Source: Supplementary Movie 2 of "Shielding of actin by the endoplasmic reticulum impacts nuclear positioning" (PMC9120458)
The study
The authors use scratch-wounded NIH3T3 mouse fibroblast cultures to ask whether the shape and distribution of the endoplasmic reticulum (ER) have a part in positioning the nucleus. Serum-starved cells at the wound edge are stimulated with the serum factor LPA, the standard way to trigger nuclear movement in this assay.

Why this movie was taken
It is the knockdown half of a pair; the other movie shows a scramble siRNA control. The cell is treated with siRNA against Climp-63, an ER-shaping membrane protein, and stably expresses GFP-KDEL, which marks the ER. Live spinning-disk confocal; the matching figure uses maximum projections of z-stacks from the ventral to the dorsal side. Single panel, with GFP-KDEL intensity shown as a thermal heatmap. Wound edge is towards the top. The printed clock (h:min) runs from 00:00 to 01:55, about 5 min per frame; the exact delay after LPA addition is not stated. No scale bar is visible in the frames shown.

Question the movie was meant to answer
In a Climp-63-depleted cell under LPA, do the ER signal around the nucleus and the position of the nucleus change over time, and if so how?

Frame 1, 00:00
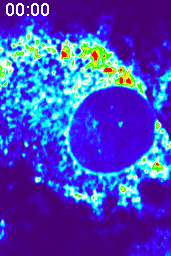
The ER of this wound-edge fibroblast forms one continuous membrane system with the nuclear envelope, and GFP-KDEL fills its lumen, so the nucleus appears as a dim, smooth oval with a thin bright rim where the envelope's own lumen lies. Climp-63 normally helps shape ER sheets by spanning their lumen, and it also binds microtubules; siRNA should have reduced it here, though this frame cannot show how far.

In starved fibroblasts generally, LPA activates Cdc42 and drives actin rearward from the leading edge. Actin cables coupled to the envelope through nesprin-2G and SUN2 pull the nucleus back while the centrosome stays near the cell centre. The experiment asks whether ER organisation also influences where the nucleus ends up.

At the start the ER is already asymmetric. Its densest patches lie against the wound-facing side of the nucleus, a broad granular network extends to one side, and only a thinner, patchy band lies behind. As this is probably a projection, bright patches could reflect stacked sheets or thicker cytoplasm, and the faint spots over the nucleus could be overlying ER or envelope folds. Along the wound axis the nucleus sits about midway in the ER field, with a little under half a nuclear length of ER in front and behind. With the plasma membrane unlabelled, its position relative to the cell centre, and any movement before recording, remain unknown.

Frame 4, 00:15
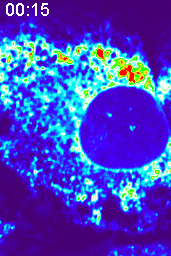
The nucleus is turning and sliding sideways, with no net movement away from the wound in these 15 minutes. Three small lumenal spots over it keep nearly the same spacing while rotating together by roughly 25 degrees, at a fairly steady pace. Their shared motion with the nucleus favours envelope folds or invaginations over loose overlying ER. In motile fibroblasts, dynein pulling between microtubules and the envelope can rotate nuclei, so it is a plausible driver here, though neither is labelled.

The nucleus also shifts along the wound edge toward the neighbouring cell and becomes slightly flattened front to back. ER patches drift the same way, but generally less, so whole-cell movement or drift may contribute to the shift but cannot explain the rotation.

The ER keeps its wound-facing bias: its dense patches regroup, still close to the front of the nucleus. Behind it, ER strands reshape and reach slightly rearward, probably ordinary network remodelling. Without the control, none of this can be attributed to Climp-63 loss.

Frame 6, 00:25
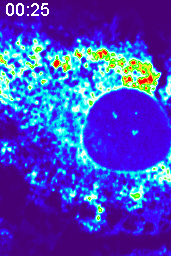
The nucleus makes one more short turn and then stops. The three lumenal spots rotate together by about 10 degrees by 00:20, then hold their orientation to 00:25 while keeping their spacing. A pause like this suggests that the opposing pulls on the envelope, perhaps from dynein on different microtubules, have come closer to balance; neither is labelled.

Just as the turning ends, the nucleus moves slightly away from the wound, by only about 3% of its own length, and keeps sliding toward the neighbouring cell. A dense ER patch behind it shifts by about the same amount, so drift or whole-cell movement explains this as well as actin-driven rearward transport does.

The ER in front reorganises more clearly. Its dense patches spread into a more continuous band and push into the corner facing the neighbour. On the flank away from the neighbour, the wound-side ER draws back from the wound by about 5% of a nuclear length, adding to a similar withdrawal before 00:15; rearward actin flow could carry it, though actin is unlabelled. The network at the rear of that flank thins in places. Wound-facing bias therefore persists, without ER gathering behind the nucleus.

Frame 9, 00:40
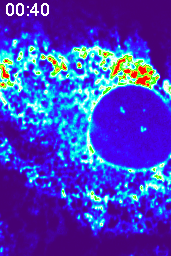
The nucleus keeps sliding sideways toward the neighbouring cell, by about 8% of its length, and regains the roughly 3% it had moved away from the wound. The earlier rearward step was therefore a fluctuation, with no sustained rearward transport so far. The dense wound-side ER corner and the patches behind the nucleus shift much less, so this time the nucleus appears to move through its ER network, not just with a drifting cell.

The rotational pause was brief. The three lumenal spots turn together by about 10 degrees by 00:35, then swing most of the way back by 00:40. This rocking suggests alternating, nearly balanced pulls on the envelope, probably from microtubule motors.

Dense ER stays packed between the front of the nucleus and the cell corner, now in brighter clumps, while strands behind fill some gaps. Compaction by the nucleus could contribute, as could thicker cytoplasm or added sheets. The ER remains biased toward the wound.

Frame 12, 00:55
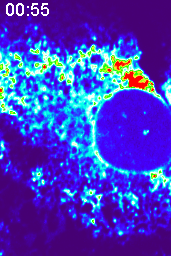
The dense ER at the wound-side corner consolidates. Separate clumps merge by 00:50 into a compact mass against the front of the nucleus, and by 00:55 the ER margin beside it has drawn inward, changing from bulging to concave. Local retraction of the cell corner, probably actomyosin-driven, would squeeze ER into less space and thicken the projected signal, so the brighter mass need not mean new membrane; the plasma membrane is unlabelled.

The nucleus slides toward the neighbour by 00:45 and then largely stalls, while the lumenal spots continue to rock by less than 10 degrees. Between 00:50 and 00:55 it steps back from the wound by roughly 3–4% of its length, its front and rear edges moving together. That is hardly larger than the earlier step that reversed, so it is not yet sustained rearward transport. A push from the retracting corner is as plausible as actin-cable pulling.

Behind the nucleus, strands rearrange into scattered clusters without matching the wound-side density.

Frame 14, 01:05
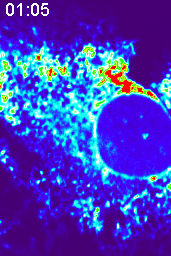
The nucleus now moves back from the wound with persistence for the first time. It steps rearward by roughly 3–4% of its length in each five-minute interval, about 10% since 00:50, which exceeds the fluctuation that reversed earlier. Front and rear move together and the interior spots follow, so this is displacement rather than compression. The paired bright spot and its nearest companion change their bearing by about 8 degrees, but the fading third spot does not share it, so any rotation is slight.

The corner margin retracts further into a deep notch, and the dense ER is drawn out into a tapering band over the front of the nucleus. Contraction there, probably by actomyosin, could push the nucleus back; nesprin-coupled actin cables could also pull it.

Rear ER patches shift the same way, one cluster farther than the nucleus, suggesting that the cell's contents are partly moving as a unit. The neighbour does not follow, which argues against stage drift. Behind the nucleus, one flank cluster breaks up into small puncta, and the ER bias remains toward the wound.

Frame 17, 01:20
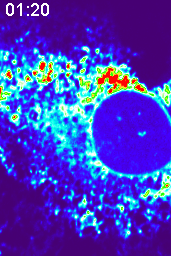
The nucleus ends its rearward run and reverses. It steps back about another 2% of its length by 01:10, then returns toward the wound by roughly 6% by 01:20, undoing about half of the displacement built up since 00:50. It also shifts about 5% away from the neighbour, mostly by 01:15. The lumenal spots move with it and barely turn, so this is translation. In this cell, rearward pull is evidently not sustained, though one knockdown cell cannot tie that to Climp-63.

The wound-side ER goes the other way. On the flank away from the neighbour it withdraws from the wound by a further 7–8% of a nuclear length, so ER there and the nucleus move in opposite directions; whole-cell drift cannot explain that, and rearward flow or edge retraction could move the ER. The wound-side corner also keeps collapsing: its projecting ER withdraws, and the dense mass settles as a broader cap on the front of the nucleus. Because the nucleus advances as this continues, the earlier idea that corner retraction pushes it back is weakened. Slackening of actin cables or opposing microtubule pulls could explain the reversal; neither is labelled.

Behind the nucleus, ER rearranges into open loops and small clusters, with some brighter patches gathering on the neighbour-facing side, but the densest ER remains wound-facing.

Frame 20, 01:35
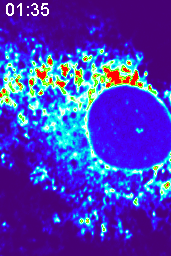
The nucleus gives up what remained of its rearward displacement. It moves another 7% of its length toward the wound by 01:30 and then stalls, returning roughly to its 00:50 position, while shifting slightly away from the neighbour. The lumenal spots advance with it and scarcely turn, so this is again mainly translation. The scattered ER clusters at the rear do not follow, so drift or uniform whole-cell movement is an unlikely cause. Weakened rearward actin coupling or forward microtubule pulls remain guesses.

The spot farthest from the neighbour fades almost completely by 01:35, while a separate faint spot appears near the nuclear front from 01:30. The fading spot may be leaving the imaged depth or changing shape, and the new one could be overlying ER or another envelope fold, so faint spots are weaker markers of rotation than the paired bright one and its companion.

ER extends a little beyond the dense cap into the notch, suggesting that corner retraction has paused or partly reversed. Bright patches also increase along the wound-side band. The rear flank thins, its network breaking into strands and isolated clusters, so ER bias toward the wound strengthens as the nucleus advances; which drives which is unresolved.

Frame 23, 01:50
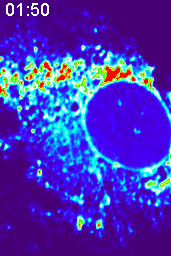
The nucleus resumes turning and makes no return move rearward. The fainter spot and the paired bright one rotate together by roughly 20–25 degrees, the wound-facing side swinging toward the neighbour. From 01:40 a third spot brightens again and turns with them at a similar pace, supporting rotation of the whole nucleus. The front edge advances by about 5% of the nucleus's length while the rear stays almost in place, so the nucleus becomes slightly longer along the wound axis. Turning of an oval nucleus probably accounts for part of that advance. Unequal microtubule motor pulls on the envelope could drive the turn; neither is labelled.

ER spreads back into the notched corner beside the neighbour, so the retraction there has partly reversed, while the dense cap stays against the nuclear front. On the opposite flank, ER withdraws from the rear margin and the wound-side band becomes more sharply set off. Rear strands rearrange around two persistent bright clusters. The wound-facing ER bias and a forward nucleus therefore persist together, without showing which causes which.

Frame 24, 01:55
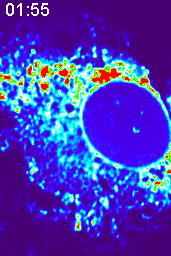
The nucleus stops turning and ends the recording forward, with no return toward the rear. Its front and rear shift by only about 1% of its length, and the lumenal spots show no shared rotation, so the pulls that turned it have probably come closer to balance. It slides about 3% of its length away from the neighbour.

The ER changes more. The bright core of the dense cap shifts about a tenth of a nuclear length along the nuclear front, away from the neighbour, while the ER texture around it moves only about as far as the nucleus, so part of the change is redistribution of signal within the cap. ER at the corner draws back slightly, so its recovery is not lasting. An ER-free hole beside the nucleus also moves away from the neighbour, suggesting cytoplasmic flow or partial cell movement. Signal along the envelope rim strengthens, though a small focus change could do this. Behind, one of the two bright rear clusters breaks up.

Across the movie, brief rearward steps reverse, dense ER stays wound-facing, and wound-side ER on the flank withdraws while the nucleus does not go with it. That pattern fits a link between ER distribution and nuclear position, but one cell cannot tie it to Climp-63 loss.

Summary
In starved wound-edge fibroblasts, LPA normally drives actin rearward, and cables coupled through nesprin-2G and SUN2 pull the nucleus back. Here GFP-KDEL shows the ER and envelope lumen; actin and microtubules are unlabelled.

The nucleus turned about 25 degrees by 00:15 and slid along the wound edge toward its neighbour, by roughly 30% of its length by 01:05. A small rearward step near 00:25 was undone by 00:40. Only from 00:50 did the nucleus move back persistently, about 10% by 01:05 and slightly more by 01:10. It then reversed, regained its 00:50 position by 01:35 and finished about 5% nearer the wound than it began.

Dense ER stayed wound-facing throughout. As the cell corner drew in (00:55–01:05), that ER became a compact mass, then a broad cap on the nuclear front by 01:20. On the flank away from the neighbour, wound-side ER withdrew rearward by a quarter to a third of a nuclear length, mainly before 00:35 and around 01:05–01:20. ER behind the nucleus stayed sparser and kept rearranging, although in places it reached further rearward.

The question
Largely answered for this cell. Both change, but the nucleus makes no lasting rearward movement and dense perinuclear ER does not form at its rear. Dense ER covers about a third of the zone just in front of the nucleus at 00:00 and over half by 01:55, but under a tenth of the zone just behind at the times checked. The envelope rim signal fluctuates without a clear trend until a rise at the last frame. The nucleus is furthest back around 01:05–01:10, then returns, ending slightly forward. Within the ER field it starts about midway and ends closer to the front margin than to the rear one.

In the paired scramble movie, the nucleus moves back by about 80% of its length, mostly between 00:50 and 01:30, and dense ER caps both its front and its rear by the end. The contrast fits Climp-63 being needed for rearward movement and for ER gathering all round the nucleus, but it is one cell per condition with no measure of depletion. Without a labelled plasma membrane or centrosome, position relative to the cell centre also remains unknown. Projected intensity may reflect thickness, and the brightest patches saturate the heatmap.

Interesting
1. The nucleus rotates and rocks, with a net turn of roughly 45 degrees in one direction. Unequal microtubule motor pulls could do this, perhaps altered by losing a microtubule-binding ER protein. I am confident of the rotation, not the cause. Test: label microtubules and chromatin, inhibit dynein, and compare with scramble cells.

2. The nucleus moves partly independently of its ER: in the 01:10–01:35 reversal, rear ER clusters stay behind while, up to 01:20, flank ER is still withdrawing the other way. Rearward flow may continue while its coupling to the nucleus slips or slackens. Moderately sure of the movement, unsure of the mechanism. Test: image actin cables with nesprin-2G, and rescue with siRNA-resistant Climp-63, including a mutant that cannot bind microtubules.

3. Dense ER compacts as the corner beside the neighbour draws in, suggesting that cell shape or contact concentrates ER locally. The coincidence is clear; causation is speculative. Test: add membrane and cytosolic volume markers, inhibit myosin locally, and check sheet content by electron microscopy.

